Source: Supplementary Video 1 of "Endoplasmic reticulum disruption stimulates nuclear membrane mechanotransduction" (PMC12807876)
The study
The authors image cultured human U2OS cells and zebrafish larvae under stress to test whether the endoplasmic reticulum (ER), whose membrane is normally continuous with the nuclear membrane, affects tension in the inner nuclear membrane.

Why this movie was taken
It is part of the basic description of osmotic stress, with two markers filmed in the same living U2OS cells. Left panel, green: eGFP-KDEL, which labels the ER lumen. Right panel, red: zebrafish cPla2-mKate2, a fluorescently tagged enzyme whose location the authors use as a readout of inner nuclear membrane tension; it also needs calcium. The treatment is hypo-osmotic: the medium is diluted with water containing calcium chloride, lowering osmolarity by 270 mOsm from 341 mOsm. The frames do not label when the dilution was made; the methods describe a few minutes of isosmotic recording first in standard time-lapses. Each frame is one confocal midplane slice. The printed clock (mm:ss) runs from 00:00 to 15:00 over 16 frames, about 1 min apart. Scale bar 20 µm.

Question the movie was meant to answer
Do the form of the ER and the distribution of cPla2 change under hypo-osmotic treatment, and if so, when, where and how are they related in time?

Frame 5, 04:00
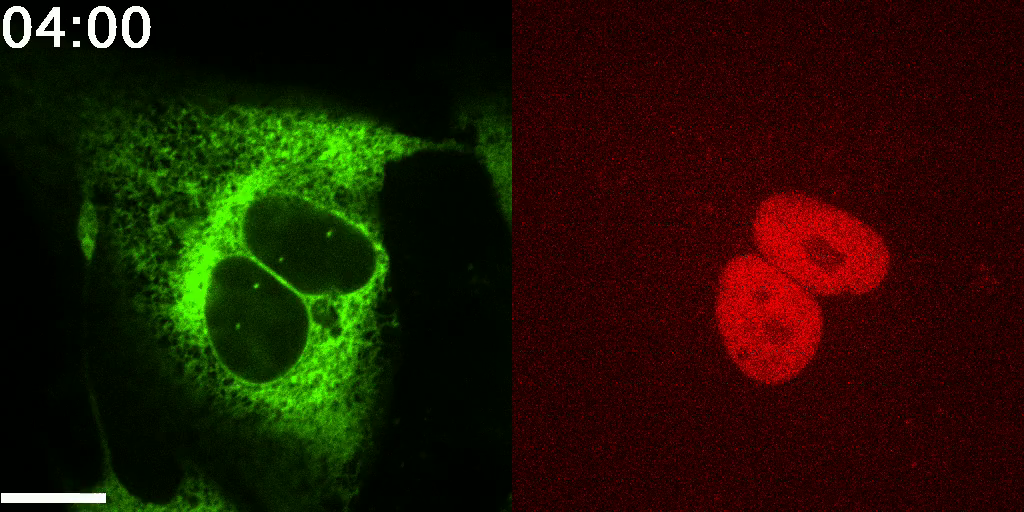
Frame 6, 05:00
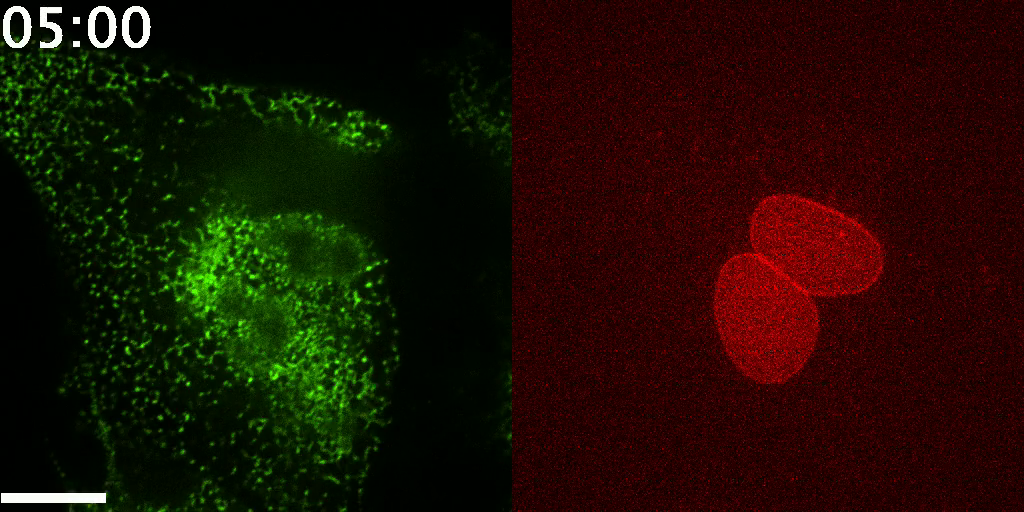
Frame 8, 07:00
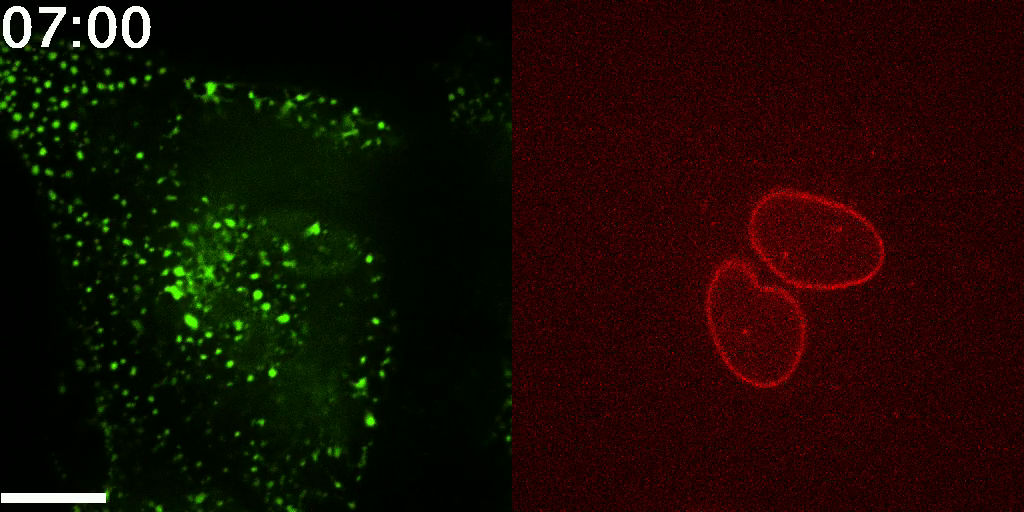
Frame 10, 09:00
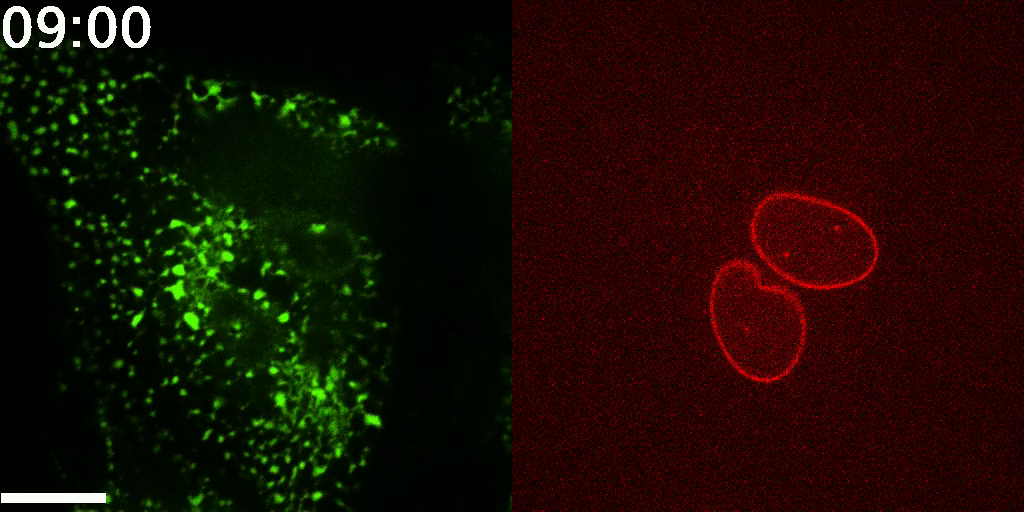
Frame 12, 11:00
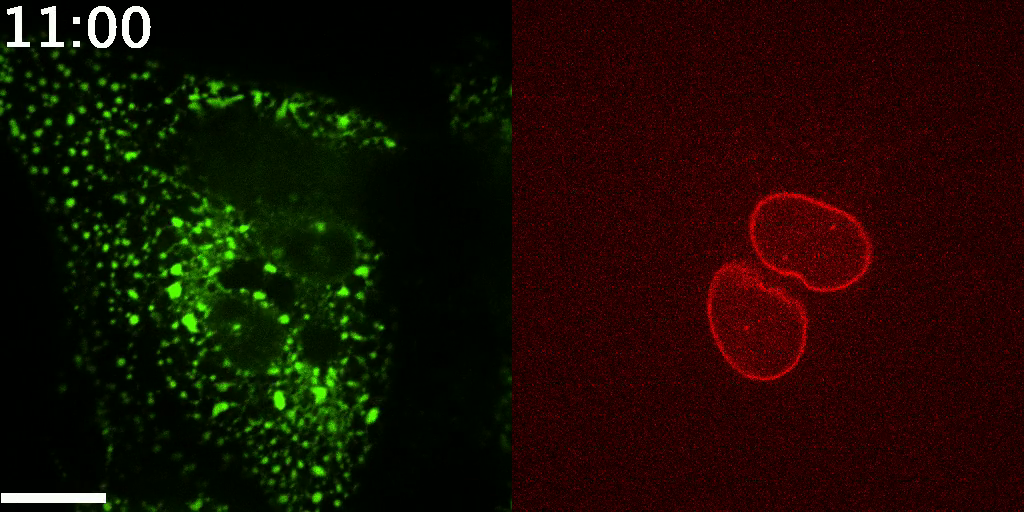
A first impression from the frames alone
CPla2 accumulates at the inner nuclear membrane without growth of the nuclear cross-section, and also on concave stretches. Seen: the rim appears at 05:00 with little change in section area. It strengthens to about 10:00 while both sections shrink between 07:00 and 09:00, and it also lines the notch. Known: binding needs calcium as well as loosened lipid packing, and tension lowers the calcium needed. Inference: tension may rise by growth in height, by loss of membrane reserve from a fragmented ER, or calcium may dominate. A concave, apparently slack stretch that still binds enzyme argues against reading tension from outline alone.

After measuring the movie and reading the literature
Nuclear rim brightens as nuclear outline shrinks
In one water-swollen human cell with two nuclei, a tension-sensing enzyme coats the nuclear membrane although the nuclear outline does not clearly grow, probably because the nuclei swell in height (not measured here), and the coat also covers a dented stretch of each nucleus.

First, what could not be tested: nuclear volume, calcium and membrane tension in this cell. The cause is therefore inferred. All cPla2 counts come from one cell with two nuclei.

When the medium is diluted, cPla2 leaves the nucleoplasm of 2 of 2 nuclei and lines their envelope. The rim is marginal at 05:00, clear at 06:00 and strongest relative to the centre at 09:00. The section does not clearly grow: the upper nucleus is about 342 µm2 before shock, 332-334 at 06-08 min, 309 at 09:00 and 261 at 15:00; cruder masks give +7% at 07:00. Between 07:00 and 10:00 the rim peak rises 26-31% while both outlines shrink 6-10%, with little change in the core. The reader's description holds.

It does not show binding without swelling. In-slice signal drops to 40% in two minutes at nearly constant area. Growth in height is the simplest reading, and the paper's stacks show volume nearly doubling in 22 nuclei, with adsorption peaking slightly later. Against it, adsorption outside the slice and some bleaching also lower the signal, which recovers little. In Video 4 core drops and partly recovers, but its section grows 12% and its rim does not lag: 0 of 1 repeat of that part. The paper's projected-area example also rises. ER membrane loss is the authors' own additional mechanism, stated even for near-constant volume. Calcium cannot be separated here, although calcium-insensitive ALPIN reaches the rim in 2 of 2 movies. Crowding of bound enzyme may supply part of the late rise.

Concave membrane binds at least as much: the ratio to the rest is at or above 1 in 10 of 11 nucleus-frames, range 0.97-1.21, beyond the null in 4. So 'much less on the notch' is not seen, with tilt and neighbour light uncorrected. That the stretch is slack is unproven. Dark voids lie on the concave stretch from 09:00 (100% within 1 µm at 09-12 min in the lower nucleus, 65-79% later), which suggests pressing vacuoles. But the notch is present at 06:00-07:00 before any void is visible, so the dent's origin is open.

After shock the nuclear outlines in green and red disagree (also), and Methods choose nuclear and ER midsections separately. The panels probably show different heights, so the void match is only approximate.

In sum: observation confirmed, mechanism untested, main puzzle largely answered by the paper's volume plots. What remains is a small case of concave binding in one cell. Fig. 2 and several other figures were not opened.

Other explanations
1. Calcium dominates binding. For: CaCl2 in the diluent, cPla2 needs calcium. Against: calcium-insensitive ALPIN1 and ALPIN2 also reach the rim. Not tested in this cell; 0.3 as a major contributor.
2. ER vesiculation removes membrane reserve. For: authors' argument, and ALPIN1 adsorption without overt swelling in permeabilised cells. Compatible with height growth; 0.4 as contributor, untested here.
3. Passive crowding of already bound enzyme as the envelope shrinks. Upper-rim band signal times perimeter rises 10-13% from 07:00 to 09-10 min, while rim peak rises 26% to 10:00 (inference); 0.35 for part of the late rise.
4. Focus or slice choice. After shock green and red nuclear outlines disagree and Methods select nuclear and ER midsections separately; 0.25 as cause of the 6-7% area step. It would not create the rim.
5. Slack concave membrane that binds enzyme: 0.15-0.2, not tested; the notch preceding visible voids leaves it open.
6. Neighbouring nucleus, rather than vacuoles, presses the notch: 0.25; the notch faces it from 06:00, but a 2-3 µm gap is present.

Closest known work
Nearest, opened: PMC12807876 (source). Same cell, rim gain, 3D volume gain, later adsorption maximum. Left as new: binding on 2 concave stretches in 1 cell, and section area against rim in 2 nuclei.
PMC11661296 (preprint of the source; opened by keyword): adds nuclear compression; no notch found.
PMC10850064 (opened by keyword): joint nuclear and cytoplasmic volume, including nuclear height; its abstract notes limits of 2D projections; its short-time test is hyperosmotic and has no cPla2.
PMC9376816 (abstract opening only): nuclei dent around obstacles like a drop with surface tension; no cPla2.
PMC12853782 (abstract opening only): nuclear deformation and phospholipase A2 in dendritic cells.
Searches 28-31 and 36 found nothing closer; known earlier cPla2 nuclear-tension papers were not returned and were not read.

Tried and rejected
Threshold-mask areas: spill between touching nuclei, halo; disagree with ridge traces (+7% upper at 07:00) and are reported as counter-evidence. First ridge traces missed the notch; redone from a trace that follows it. Spearman of mask area with rim over frames 6-16: 0.19 and -0.40, not significant, uninformative with 11 points. Saturation or display rescaling: rejected. Bleaching as the main cause of the sudden drop: unlikely, since core recovers (31 to 50 upper; 49 to 77 in Video 4), but some bleaching is not excluded because the total stays low. My earlier wording 'within or barely above the null' for concave membrane was too weak: 4 of 11 peak and 5 of 11 integrated values exceed it. Rim lag in Video 4: looked for, not found.

